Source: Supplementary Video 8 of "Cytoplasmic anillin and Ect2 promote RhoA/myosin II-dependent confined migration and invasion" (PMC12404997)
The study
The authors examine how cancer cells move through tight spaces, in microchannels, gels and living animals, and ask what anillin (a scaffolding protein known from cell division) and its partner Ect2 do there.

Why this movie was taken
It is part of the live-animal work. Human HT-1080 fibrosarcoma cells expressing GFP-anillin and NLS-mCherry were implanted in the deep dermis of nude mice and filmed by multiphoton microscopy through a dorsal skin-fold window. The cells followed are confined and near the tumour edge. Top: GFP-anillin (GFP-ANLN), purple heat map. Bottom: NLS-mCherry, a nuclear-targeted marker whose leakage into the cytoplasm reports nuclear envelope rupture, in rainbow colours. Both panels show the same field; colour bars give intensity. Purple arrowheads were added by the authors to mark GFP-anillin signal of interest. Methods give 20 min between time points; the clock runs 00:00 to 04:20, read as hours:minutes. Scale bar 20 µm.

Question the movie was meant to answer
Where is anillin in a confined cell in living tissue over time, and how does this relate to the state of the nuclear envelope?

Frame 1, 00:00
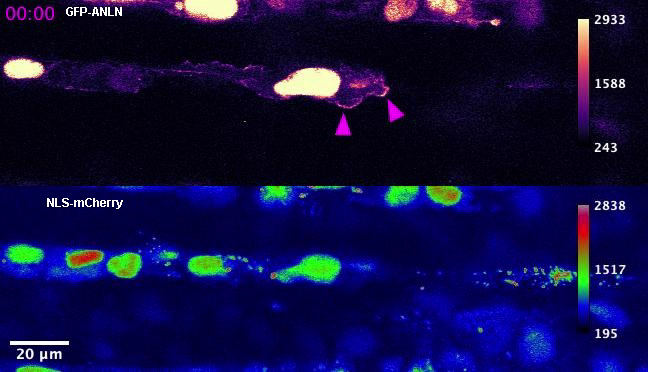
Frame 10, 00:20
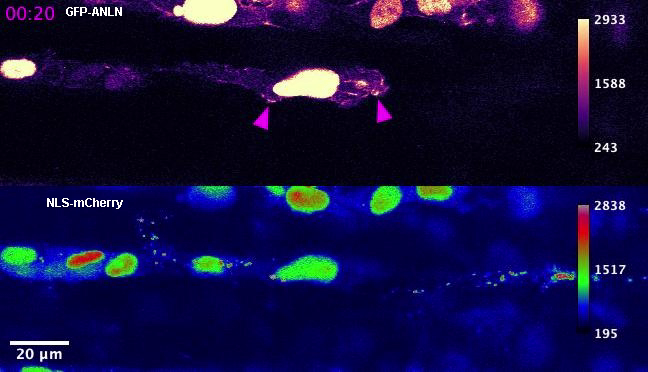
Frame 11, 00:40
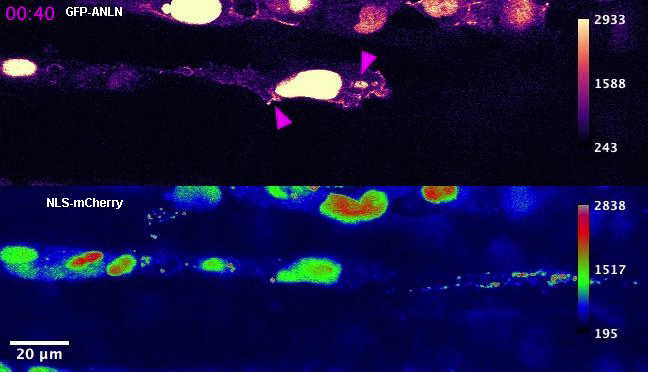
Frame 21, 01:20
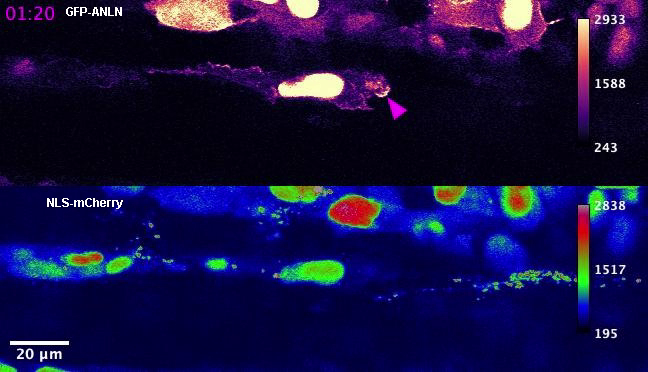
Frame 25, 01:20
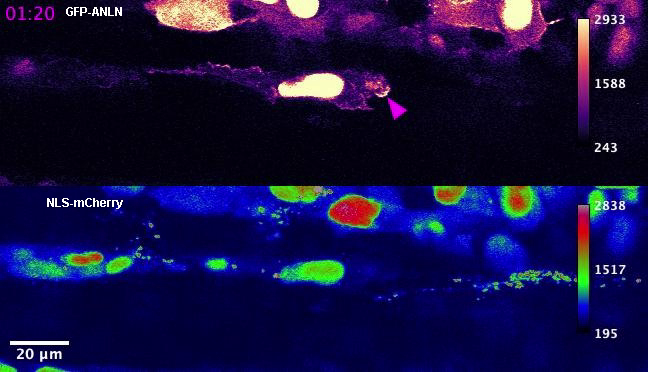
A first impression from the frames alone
A non-dividing cell keeps rebuilding cortical anillin for over four hours with no detectable ongoing NLS-mCherry leak. In the frames, extranuclear anillin is present at all 14 time points as a rim, cup, clumps, beaded rim and bulge neck. After 00:00, NLS-mCherry in front of the nucleus stays at only about 10-15% of nuclear level. It is established that interphase anillin is held largely in the nucleus and that leaked NLS-mCherry can be reimported after repair. My inference is that the cortical pool may outlive the rupture that released it, a cortical memory of a past rupture, because cortex-bound anillin could escape reimport. Export, incomplete import at high expression, or new synthesis fit equally well. The haze at 00:00, about a quarter of nuclear level and lost by 00:20, is the only hint of an earlier rupture. It overlapped the internal anillin patch rather than filling the cell.

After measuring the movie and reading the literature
Anillin stays at cell edge without nuclear leak
In one cancer cell squeezed in living mouse skin, anillin is seen in changing patches at the cell edge at all 14 time points over more than four hours with no detectable nuclear leak; the authors already report and plot this for what appears to be the same cell.

What cannot be tested comes first. Nuclear GFP is saturated, there is no rupture-site marker, and sampling is every 20 minutes. Where the edge anillin came from, and whether it remembers a past rupture, is therefore untested in this cell.

Anillin is mostly nuclear between divisions, so anillin at the edge of a non-dividing cell raises the question of whether it leaked out. The observation holds for this one cell: edge anillin at 14 of 14 time points, changing shape, with mCherry in front of the nucleus at 8-11% of nuclear level throughout. Cytoplasmic mCherry doubles, but so does nuclear mCherry. The same kind of measurement sees the leak in Video 7, where the rear goes from 4% to 55%. Front anillin rises by about two thirds, mostly after 02:40, as the nucleus rounds and the tail shortens. One neighbour does not brighten; an upper-right region does, apparently as cells enter it. The 00:00 haze is local, and the rear decay belongs to a separate body. Against a flat reading, front mCherry ticks up at 03:20 with the anillin rise, from 7.6% to 9.7%. This is within the earlier range, but a tiny leak is not excluded. By eye, edge anillin without visible leak repeats in 2 of 2 matching movies.

The memory idea is partly supported. In 1 of 1 measured channel cell (Video 5), nucleus/front mCherry falls from 6.1 to 1.9 and partly recovers, while the rear anillin cup stays bright for over an hour. Edge anillin can outlast most of a leak. But that cup also brightened at the rupture, and recovery was incomplete, so continuing supply is possible. In the paper's counts, edge anillin mostly forms without or before rupture, and cytoplasmic anillin exists without confinement. A past rupture is possible here but not needed. Twenty minutes after the Video 5 rupture the front still read about a quarter of nuclear level, so a leak that large would probably have been caught; smaller ones would not.

None of this is new. The text cites this video for rupture-independent membrane anillin. Fig. 4f,g appears to show this cell and plots both ratios over 14 points. Extended Data Fig. 3 and the supplement titles agree. Extended Data Fig. 2y,z follows anillin through rupture and repair, and the preprint proposes cortical persistence beyond rupture events.

Verdict: real, and already the authors' stated result. What remains is one nuclear extension at 02:40 before the anillin rise, one event in one cell.

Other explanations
(1) Memory of a rupture before 00:00, about 15% for this cell. For: in 1 of 1 measured cell (Video 5), mCherry N/F falls 6.1 to 1.9 and recovers to 4.0-5.0 while the rear cup stays at 141-224 and front cytoplasmic GFP at 27-36 for over an hour (display values, exposure raised, nuclear GFP clipped early). Against: recovery there is partial, so some continuing leak could feed the cup; in the main cell no rupture is seen and front mCherry does not decay from 00:00; edge anillin often precedes rupture. The needed test, a past-rupture marker, is absent. (2) Brief or small ruptures missed at 20 min, about 12%. For: 02:40 nuclear extension and 03:20 uptick. Against: in Video 5 the front still reads about 26% of nucleus some 18-20 min after rupture (N/F 3.8), so a leak of that size should have been caught, if repair in tissue is no faster than in that one channel cell; a smaller one would not. (3) Overexpression with incomplete import, export or new synthesis: sources of the pool, compatible with the main explanation and not separable. (4) Focus or display artefact for the whole pattern, about 3%: rims and cups recur at every point and one neighbour is stable. Part of the late rise could still be focus or cell rounding.

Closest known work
Nearest: PMC12404997 (opened; source), apparently the same cell, same observation and rupture-independent reading; it does not argue that a past rupture explains this cell. PMC10802709 (opened; its preprint) proposes that scaffolding 'may facilitate the cortical persistence of the anillin/Ect2 machinery beyond individual NE rupture events', essentially the cortical-memory idea. PMC9683116 (opened, one passage; tagged anillin/Ect2/RhoA in cytokinesis): no confined migration in that passage, not a match. PMC13661264 (search opening only): leakage without rupture in confined zebrafish neural crest; no anillin in the opening. Left as new: only the timing of the 02:40 nuclear extension before the late anillin rise, one event in one cell.

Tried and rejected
Falling rear mCherry as residue of an old rupture: rejected, a separate fading body causes it. The 00:00 haze as a cytoplasm-filling leak: not supported. Late rise in cytoplasmic mCherry as a sustained leak: not supported, it tracks a doubling of nuclear signal and other nuclei also brighten; a very small leak at 03:20 remains possible. Global GFP gain: unlikely, left neighbour and background stable; an upper-right region does brighten (319 to about 1430), with cells moving into it in the stills, so it is not a clean control and counts mildly against. Nuclear GFP loss as a test of the pool's source: impossible, saturated. Not done: ratios in Videos 6, 9 and 10.

